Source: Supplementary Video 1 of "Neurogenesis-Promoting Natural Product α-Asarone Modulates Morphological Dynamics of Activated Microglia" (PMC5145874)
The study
The authors test how α-asarone, a compound from a herb used in traditional Chinese medicine, acts on microglia exposed to an inflammatory stimulus, using the BV2 microglial cell line, primary rat microglia and zebrafish larvae.

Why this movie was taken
It is the time-lapse part of the BV2 work. Two panels are side by side. Left: cells given lipopolysaccharide (LPS, a bacterial inflammatory stimulus). Right: cells given LPS in the presence of 3 µM α-asarone; the methods describe a 2 h pre-treatment with α-asarone before LPS. Bright field, 20X objective, no fluorescent marker, cells kept at 37°C with 5% CO2 in a 96-well glass-bottom plate. Each panel is described as one field in a well. Images were taken every 10 min for 24 h; the file repeats frames (about 145 distinct images). No clock or scale bar is visible in the first and last frames. The LPS dose in this movie is not stated (0.1 or 1 µg/ml in the methods).

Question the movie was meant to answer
What do the shape and movement of the cells do over 24 h in each panel, and do the two panels differ?

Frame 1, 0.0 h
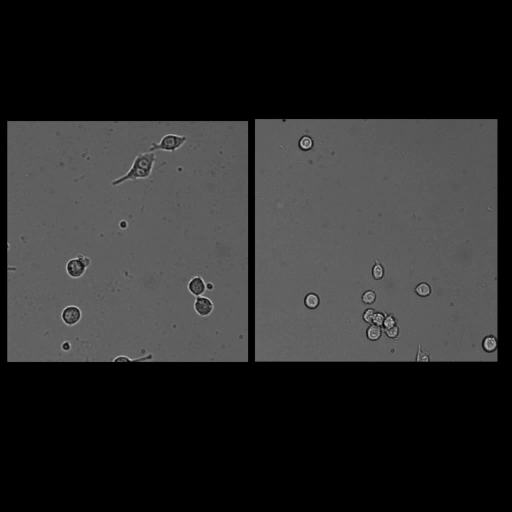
These are BV2 cells, an immortalised mouse microglial line that keeps much of the innate immune machinery of the brain's resident macrophages. In such cells, LPS is known to engage TLR4 with CD14 and MD-2, driving NF-κB and MAP kinase signalling, cytokine and nitric oxide production, and, over hours, remodelling of actin and adhesions that can change spreading and migration. The experiment asks whether α-asarone alters that shape and movement response. Bright field reports only form and motility, not inflammatory output.

At the start, the LPS-only field holds a mixed population. Two neighbouring elongated bodies are adherent and polarised with tapered processes, the larger with two nucleus-like profiles (a binucleate cell or two apposed cells), and a cell at the field edge extends a long process. The others are round, so weakly spread; one carries bleb-like protrusions. With α-asarone, nearly all of about a dozen cells are compact and round, five of them clustered, though one has a short protrusion, several have rough margins and an edge cell is tapered.

The fields therefore already differ before any time course. Pre-treatment could contribute, but so could recent plating, local density or chance in one field each; the focus also differs, so cell brightness cannot be compared.

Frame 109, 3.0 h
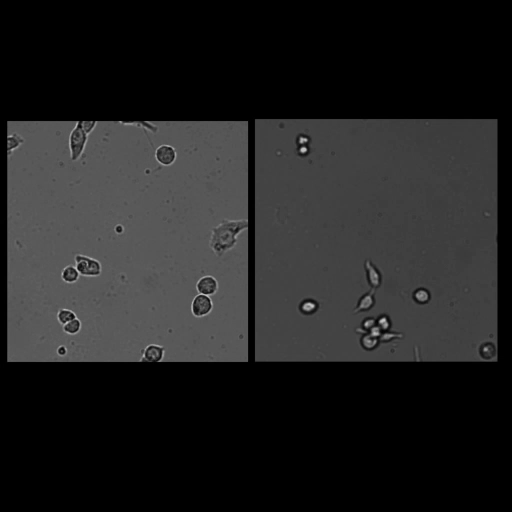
Both populations are remodelling their adhesions, but the LPS-only cells travel farther. There, the elongated pair retracts its long tail within 0.5 h, migrates and separates; one member leaves the field, while its partner polarises, then rounds up by 3 h, with a thin thread, probably a membrane tether or retraction fibre, beside it. A broad, ruffled cell crawls in from the side. The blebbing cell becomes multilobed by 1 h, then resolves into an angular body with two nucleus-like profiles and a small round one, which suggests an irregular division. Another round cell becomes two equal apposed bodies at 2.7 h, as expected of cytokinesis.

With α-asarone, the two cells above the cluster become spindle-shaped and touch, and clustered cells extend processes, with little net displacement, so polarisation is not blocked. The topmost isolated cell blebs and splits at 2.5 h into two smooth, similar bodies, probably by division. The round cell at the lower corner instead breaks into lobes at 1.0 h, re-rounds as a condensed body by 1.3 h and turns granular, then dull, which fits apoptosis-like death, although bright field cannot prove it. Recovery from plating could explain spreading in both fields.

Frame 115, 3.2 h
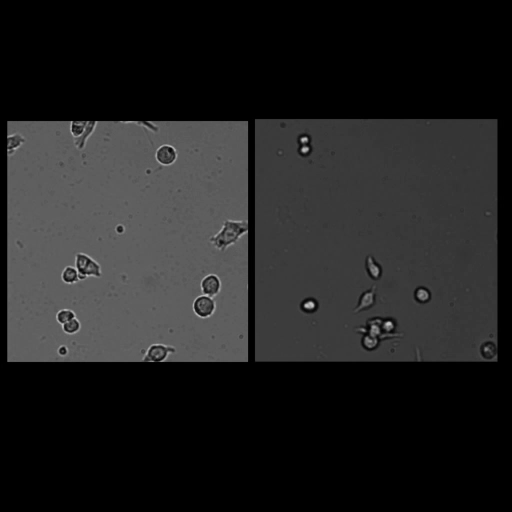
Individual cells are switching between protrusion and retraction within a single 10 min step, which fits fast turnover of actin and adhesions rather than a field-wide change of state. With LPS alone, the broad ruffled cell pulls in its thin sheet and keeps a narrower body with spiky margins, probably retraction fibres where adhesions still hold. The cell at the lower edge extends a side process, and the tapered cell at the upper edge shortens as it and its neighbour rearrange. In the touching round pair, one cell becomes rounder and a short strand joins the two, perhaps a membrane tether. The angular body turns triangular with an internal boundary, so it may be two apposed cells. The suspected daughters stay together.

With α-asarone, the upper spindle cell shortens and loses contact with its partner, and the cluster rearranges, while isolated round cells hardly change. Shape remodelling continues in both fields, so this step does not separate the treatments.

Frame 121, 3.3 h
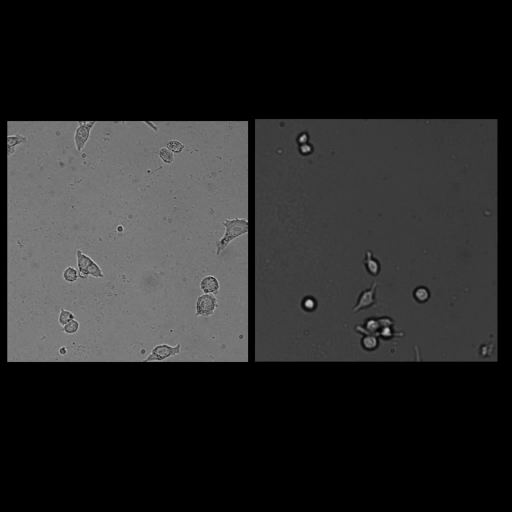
The BV2 cells exposed to LPS alone are proliferating: the cell that had polarised and then rounded up by 3 h is replaced within one 10 min step by two similar, smaller, touching bodies, as expected of cytokinesis. Its rounding was therefore probably mitotic rounding, and the thin threads around it were probably retraction fibres; only a short one is now clear.

Nearby, one of the earlier probable daughters pushes out a pointed protrusion, consistent with re-adhesion about 40 min after division. The lower cell of the round pair gains a spiky margin and begins to spread, while the broad cell at the side extends a tail. Sharper focus exaggerates surface texture, but not these outlines.

With α-asarone, the upper spindle cell extends a narrow process and the cluster rearranges again. The lower-corner cell, which fragmented at 1.0 h and then turned granular, abruptly loses its round, refractile outline and collapses into an irregular remnant. That is probably membrane rupture late in cell death rather than division, since no intact daughters form. Round cells here can thus be interphase, mitotic or dying, so rounding cannot be equated with an LPS or drug response.

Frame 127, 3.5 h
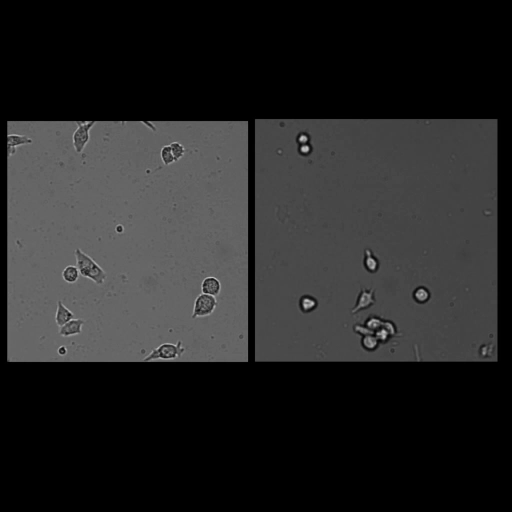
The probable daughters in the LPS-only field are re-spreading after division, which supports the earlier cytokinesis reading. Both now have angular, tapered outlines, and the one that was still round at 3.3 h has pushed out corners within one 10 min step, as expected when actin protrusion and substrate adhesions are rebuilt on leaving mitosis. The newer daughters remain together but have lobed, irregular margins, probably the blebbing common as cortical tension settles after cytokinesis.

Nearby, the triangular body lengthens while its internal boundary becomes less distinct, so one cell or two overlapping cells remain possible. The lower cell of the round pair trades its spiky margin for a tapered point. The broad side cell leaves the view entirely, through rapid tail retraction and migration or through detachment.

With α-asarone, the lower spindle cell loses its long upper process and forms short points, and the cluster compacts. One isolated round cell develops a three-cornered bright profile, which could be early shape change or abnormal division. Remodelling therefore continues here, but mostly in place.

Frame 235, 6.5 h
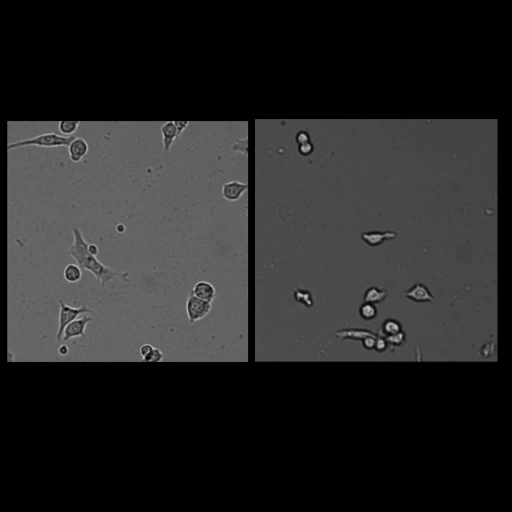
Cells in both fields keep cycling between migration, rounding and re-spreading, and the α-asarone-treated cells polarise more before some shorten again. With LPS alone, the newest daughters become end-to-end spindles by 6 h and move to the field edge, supporting completed cytokinesis. A cell entering from the side rounds up by 5.2 h and re-spreads by 6.3–6.5 h with no sister visible beside it, so rounding need not mean division. The lower-edge cell, probably the same one throughout, rounds by 5.2 h and is two bodies by 6.0 h, suggesting division. The elongated central body spreads, with an internal boundary between two nucleus-like profiles (a binucleate cell or two apposed cells); a small round body emerges at its side from 4.5 h, perhaps a bleb or fragment.

With α-asarone, the formerly round isolated cell and the upper spindle extend processes from about 4–4.7 h, and a cluster cell stretches into a long spindle, so actin and adhesion remodelling remain possible. The cluster's large round cell becomes two smaller ones within one step at 5.2 h, probably by division. The three-cornered cell breaks into shifting lobes and strings by 4 h and never re-spreads, so apoptosis-like fragmentation is likely, although bright field cannot prove death. By 6.5 h the upper spindle has drawn in much of its length.

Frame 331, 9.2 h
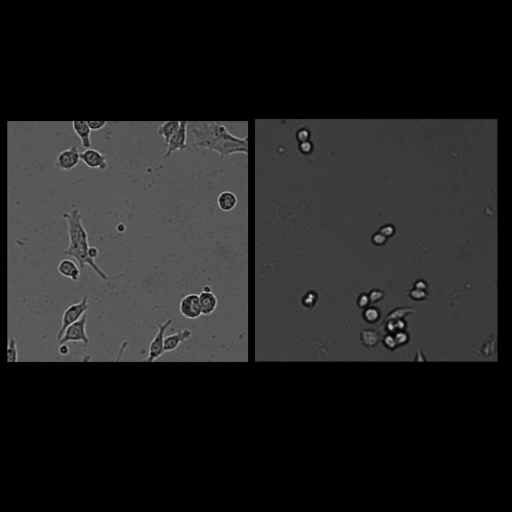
The α-asarone-treated cells are proliferating: four cells pass through what looks like mitosis one after another. The upper spindle rounds by 6.8 h and is two bodies by 7.3 h. The cell above the cluster rounds by 7.2 h and is paired by 7.8 h, the isolated polarised cell rounds at 7.5 h and is paired by 8.2 h, and a round cluster cell cleaves at about 8.8 h. The first daughters bleb for up to about 30 min, then become smooth, similar-sized bodies, which favours cytokinesis over fragmentation. The polarisation I noted at 6.5 h was therefore transient in these cells. Their close timing could reflect partial cell-cycle synchrony or chance. Most daughters remain compact at 9.2 h, while the cluster holds a tapered cell and a flat, spiky one. The three-cornered cell stays lobed, further supporting death.

With LPS alone, a broad, flat cell spreads in from the upper edge, and the lower-edge daughters stay compact for about 2.5 h after division before they taper. The side cell elongates, then rounds by 8.7 h, possibly entering mitosis. The upper spindle abruptly withdraws its long process at 8.5 h, and a neighbour from the group above it moves down beside it, so the two compact linked bodies are a rearrangement of existing cells. Rounding within active proliferation thus confounds any shape comparison.

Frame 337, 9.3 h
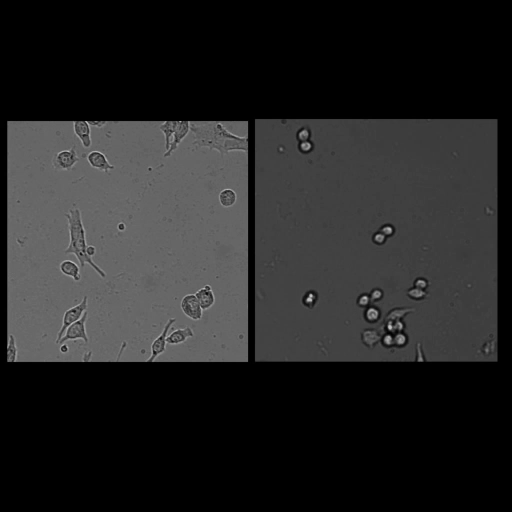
The LPS-only cells keep remodelling adhesions and contacts within this 10 min step. The two linked bodies near the upper edge come apart: their connecting strand is no longer visible, one gains a spiky margin, and the other tapers to a point directed away from its partner. Because these were neighbours that had come together without a division, this is probably rupture of an adhesive tether as each cell starts to migrate. In the large touching pair, one cell lengthens into an oval and the other becomes lobed beside its small attached body, so their contact narrows, perhaps as cortical tension and adhesion change. One lower-edge daughter broadens its blunt tip into a small fan, probably an actin-driven lamella. The round side cell stays single, so mitosis remains unproven. Sharper focus explains the new internal texture.

With α-asarone, the daughter pairs stay together and mostly compact; one cell sharpens its points, while another daughter rounds further and the cleaving cluster cell remains a tight pair. Re-spreading is therefore limited so far, but one step cannot attribute that to the drug.

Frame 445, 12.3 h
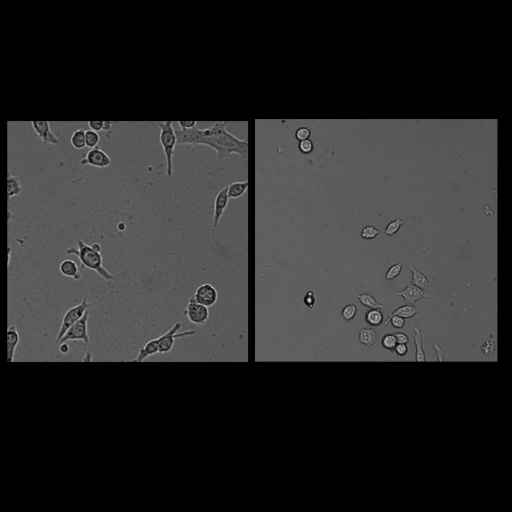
The α-asarone-treated daughters are now leaving their compact post-mitotic state, so the limited re-spreading I noted at 9.3 h was at least partly a delay. The pair beside the cluster flattens into spiky, process-bearing cells by about 10 h, under 2 h after division. The isolated upper pair flattens from 10.0–10.5 h, about 3 h after its division, and forms two short spindles still joined by a thin strand at 12.3 h, probably a tether or midbody remnant. A small cell leaves the cluster as a spindle by 11.3 h, and others disperse. Another cluster cell divides at 10.8 h and its products bleb before becoming smooth, so proliferation continues. The topmost pair stays round, and the lobed three-cornered cell condenses further, strengthening the case for death.

With LPS alone, the round side cell divides by 10.2 h, confirming mitotic rounding; its daughters are tapered or spindle-shaped within about 1–1.5 h. A cell at the upper edge rounds and divides by 11.2 h, but its daughters remain compact. The spiky cell freed at 9.3 h migrates across to the opposite edge. The long central cell retracts its upper end by 11.7 h. Re-spreading times vary widely within each field, so these few divisions cannot establish a drug effect.

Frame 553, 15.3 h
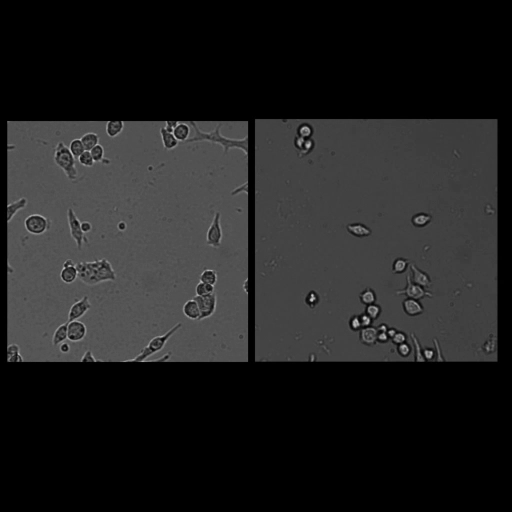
The LPS-only BV2 cells go through a burst of division. The long central cell becomes a single large sphere by 12.7 h and breaks into several lobes at 13.5 h. By 15.3 h it has yielded a spindle and a broad, flat cell that had been joined by a thread, so its irregular division may be multipolar, as a binucleate cell could produce. The lower-left pair born at 2.7 h re-enters mitosis: one sister rounds by 14.2 h and divides at 14.5 h, with spread daughters within 40 min, and the other is round by 15.3 h. The cell below the upper pair divides at 14.8 h. The large touching pair becomes four bodies by 14.2 h, suggesting at least one division.

With α-asarone, the isolated sisters lose their joining strand and move apart, consistent with abscission. Several tapered cluster cells shorten, while the flat, spiky ones persist. One topmost cell and two round cluster cells split at 14.8–15.0 h. The topmost cell had stayed round since its own birth at about 2.5 h, and one cluster cell since about 5 h, far longer than a mitosis, so they probably spent interphase weakly spread. Their products bleb irregularly, as dividing cells do here, though fragmentation is not yet excluded.

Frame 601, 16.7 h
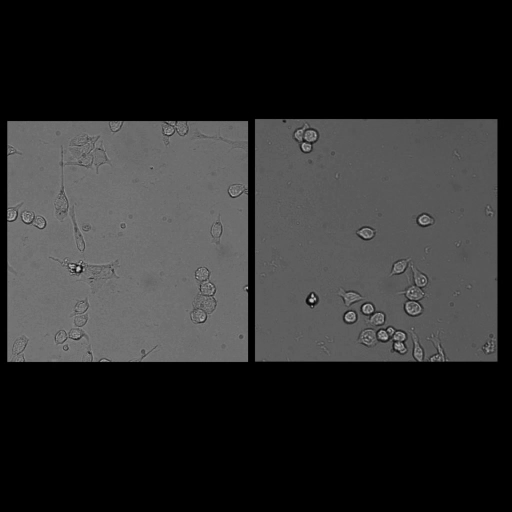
One BV2 cell in the LPS-only field blebs violently while its neighbours divide and re-spread. The round cell touching the broad, flat cell swells, becomes lobed by 15.8 h, breaks into blebs and beaded strings by 16.2–16.4 h, and condenses into a compact, irregular body by 16.7 h. Apoptosis-like disassembly would look like this, but so would an abnormal division with strong cortical blebbing, so its viability is doubtful. The broad cell stays spread beside it; microglia can engulf debris, but no uptake is visible. Two round cells divide, by 15.7 and 16.0 h; the first is the second of the lower-left sisters, and its daughters briefly turn angular, then compact. The round group near the upper edge flattens into process-bearing cells, while its broad neighbour moves away on a lengthening tail. A focus shift at 16.7 h exaggerates the loss of contrast.

With α-asarone, the irregular products in the topmost group and cluster become smooth, intact cells, so division is likelier than the fragmentation I considered at 15.3 h. One cluster cell migrates out and spreads into a spiky fan, showing that protrusion persists. The undivided topmost cell swells by 16.5 h, as before mitosis. The three-cornered remnant is unchanged.

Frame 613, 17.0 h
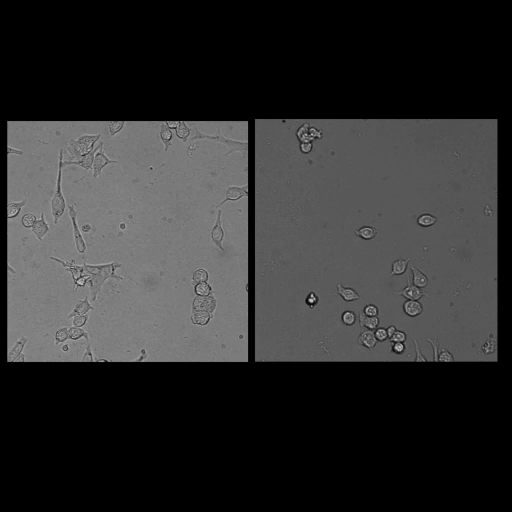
The BV2 cells exposed to LPS alone are rapidly rebuilding adhesions. One of the recently compacted daughters at the side flattens into a spiky, angular cell by 16.8 h, about 50 min after division, while the round cell touching it stays round, so these sisters re-spread asynchronously. A rounded cell at the opposite edge becomes tapered and extends a process, and the broad central cell pushes out a longer point. The doubtful remnant beside it loosens into bright lobes, then becomes dimmer and angular with pointed projections. Secondary breakdown, handling by the broad cell or partial re-spreading could each explain this; a focus change may contribute to the dimming.

With α-asarone, the swollen, smooth cell in the topmost group gives way within one step, at 16.8 h, to two halves surrounded by blebs. This is probably a division with strong cortical blebbing, the pattern its neighbour and several other treated cells showed, although early fragmentation is still possible. The spiky fan narrows into a tapered cell, probably by retraction, while the isolated sisters remain short spindles.

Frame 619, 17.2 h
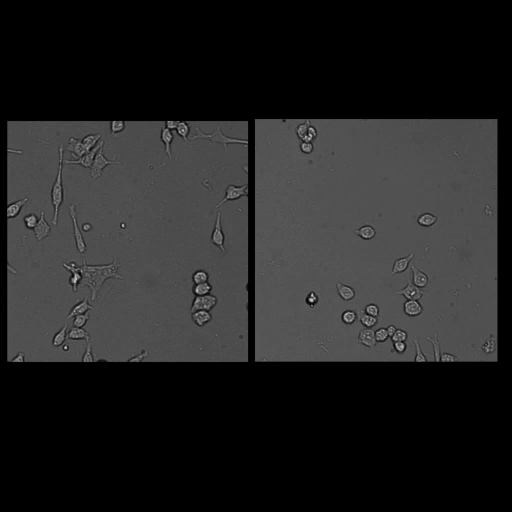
The LPS-only cells keep protruding and retracting on a minutes scale, while the doubtful remnant beside the broad, flat cell contracts. Its long pointed projection shortens within one 10 min step and its body condenses into a narrow, lobed core, which argues against simple re-spreading; cortical contraction after heavy blebbing or collapse of a dying cell would both fit. The broad cell stays spread against it, but no uptake is visible. Nearby, a compact cell in the lower group becomes teardrop-shaped and loosens from its neighbour, and the long spindle gains a second tail, probably by actin-driven protrusion. The round cell touching the angular one becomes lobed. A focus and illumination shift exaggerates the new contrast, but not these outlines.

With α-asarone, the topmost lobes draw into a more compact group, as blebs do when they retract after cytokinesis. One cluster cell lengthens into a spindle, whereas the former fan cell and one isolated sister shorten, so remodelling continues with little displacement.

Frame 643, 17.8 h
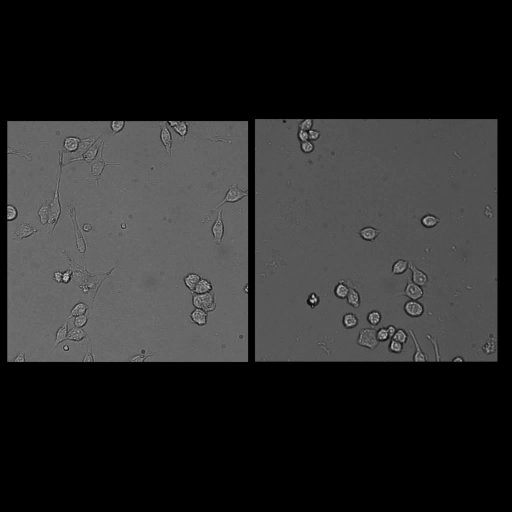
The LPS-only BV2 cells keep cycling between rounding and re-spreading, with sisters catching up asynchronously. The round cell beside the angular one flattens after 17.6 h, nearly an hour later than its probable sister, which elongates and moves against the long spindle. A tapered edge cell and one cell in the upper group round up, possibly entering mitosis, although neither has divided. The doubtful remnant withdraws its projections by 17.5 h and resolves into two bright, similar bodies that become lobed; late or abnormal cytokinesis and apoptotic fragmentation both fit. The broad cell thins to long points; focus change accentuates this, and its new internal granules do not prove uptake.

With α-asarone, the topmost lobes settle into smooth bodies, so the group now holds four cells where there were three. That supports division of the swollen cell, with blebbing as a transient part of it, over early death. Both topmost sisters have thus divided without ever having spread. One cluster cell leaves its partner and reaches the tapered neighbour within about 20 min, so movement here is not always small. A flat cluster cell rounds, then re-spreads within about 20 min without dividing, as expected of adhesion turnover.

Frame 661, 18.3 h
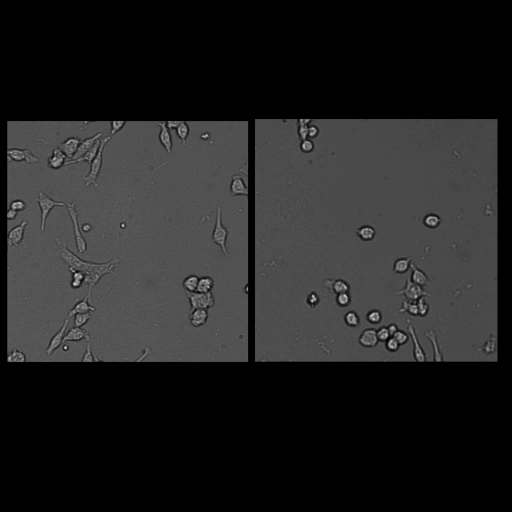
The LPS-only BV2 cells are rapidly remodelling adhesions and contacts. One cell of the long-spindle pair rounds partway along its former upper process by 18.2 h and reaches the upper group as a lobed body by 18.3 h, probably by releasing its rear and contracting along a still-anchored tail; its partner stays behind as a three-pointed cell. The upper-group cell I suspected of entering mitosis becomes angular without dividing, whereas the round cell at the side edge becomes two small bodies, suggesting division. The doubtful remnant, still apart at 18.1 h, lies under the broad cell's margin by 18.2 h. That cell may have drawn it in as debris, but the bright bodies remain distinct, so engulfment is unproven.

With α-asarone, the large oval cluster cell becomes two bodies by 18.0 h, and both look irregular or spiky by 18.2 h. If this is division, slow re-spreading is not universal under the drug. Meanwhile, the flat cluster cell rounds again and the isolated sisters shorten with little displacement. The sharper focus at 18.3 h exaggerates outlines in the LPS-only field.

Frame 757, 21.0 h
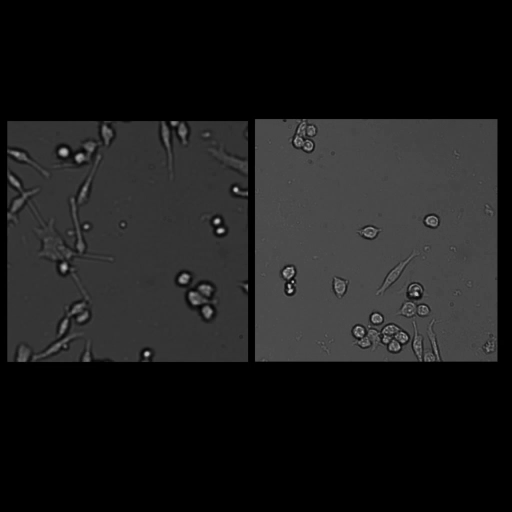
The α-asarone-treated BV2 cells appear to be interacting with dying neighbours, as phagocytes would. One cell leaves its pair, touches the three-cornered remnant at 19.3 h and spreads against it by 19.5 h, then rounds by 20.7 h with the remnant still attached, so tethering has occurred without clear uptake. Dying cells can recruit phagocytes with nucleotides and other find-me signals (PMC9456247) and expose phosphatidylserine, but neither is measured here. In the cluster, a round cell breaks into lobes at 19.8 h and condenses by 20.0 h; its neighbour, probably its sister from the 8.2 h division, rounds and by 21.0 h seems to contain bright bodies. That is the strongest engulfment candidate so far, although overlap could mimic it. The flat cluster cell, already rounded at 18.3 h, becomes two at 18.5 h, one of which re-spreads quickly. Another cluster cell becomes a long, displaced spindle.

With LPS alone, the broad cell retracts its body by 19.2 h, leaving long, anchored processes. The doubtful remnant's two bodies rejoin as one round body at 18.5 h, as a failed cytokinesis would, although a rounding corpse could look similar; it stays outside. Division continues at the lower edge at 19.8 h and in the side spindle, which rounds by 20.7 h and is two bodies at 21.0 h.

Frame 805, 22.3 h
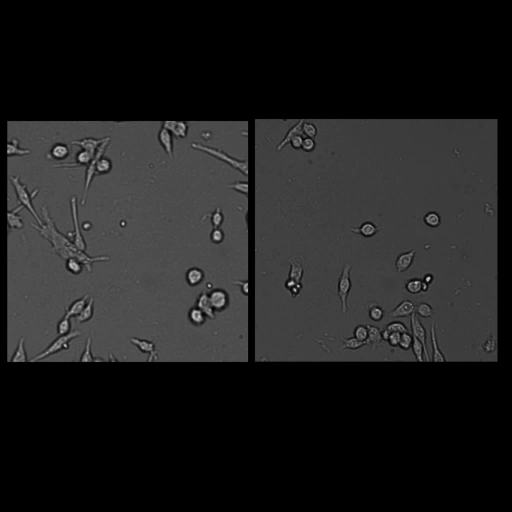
The α-asarone-treated cells are handling cell remnants at their surfaces without clearly ingesting them. Bright lobes emerge from the outline of the cluster cell by 21.2 h, then shift from side to side around it and lie outside at 22.3 h, so my engulfment candidate at 21.0 h was more likely overlap or surface tethering, although expulsion is possible. The three-cornered remnant moves over its partner around 21.7–21.9 h, but stays distinct at one end as that cell re-spreads by 22.3 h. The long spindle collapses towards its upper end between 21.3 and 21.7 h, probably through rear release and contraction. In contrast, the former partner of the remnant-bearing cell gradually elongates into a spindle, while the two isolated sisters stay short.

With LPS alone, the broad cell loses its lower anchored process after 22.0 h and narrows, with the doubtful body still outside. A round lower-edge cell spreads by 21.9 h without visible division. In the round group, one cell enlarges, perhaps approaching mitosis, and a small body, possibly a shed bleb, is left behind. Both fields therefore remain motile.

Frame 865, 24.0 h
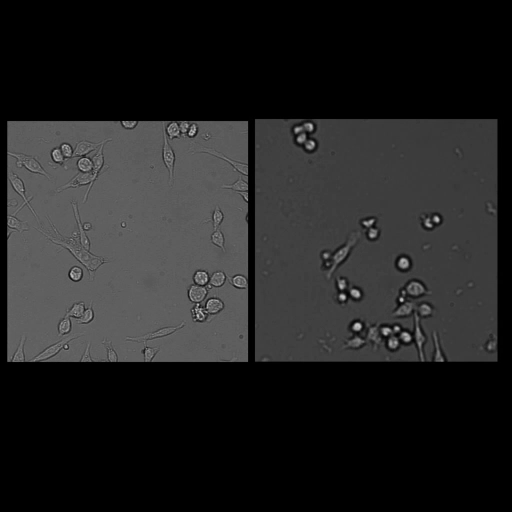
Both BV2 populations end the day still dividing. With α-asarone, one isolated sister and the former partner of the remnant-bearing cell round by 22.7 h and pair by 23.0 h; the other isolated sister pairs by 23.3 h. The new daughters bleb for tens of minutes, as earlier ones did. The two sisters were born together at 7.3 h, so their cycles lasted about 15.7 and 16.0 h. The cell tethered to the three-cornered remnant fans out a lamella, then elongates and migrates, carrying it outside; the other remnants also remain uningested. A neighbouring spindle rounds in the last 10 min.

With LPS alone, the enlarged cell cleaves by 22.7–22.8 h, as suspected. An upper round cell spreads, rounds by 23.7 h and divides by 24.0 h. A cell in the round group abruptly becomes beaded in the last step; that may be apoptosis, but violent blebbing also accompanied divisions here, and the movie ends. The doubtful body separates as a smooth, round cell, so survival after a failed division is now at least as likely as death.

More LPS-only cells finish spread, but mitotic rounding, starting differences and the absence of an LPS-free control prevent attributing this to α-asarone.

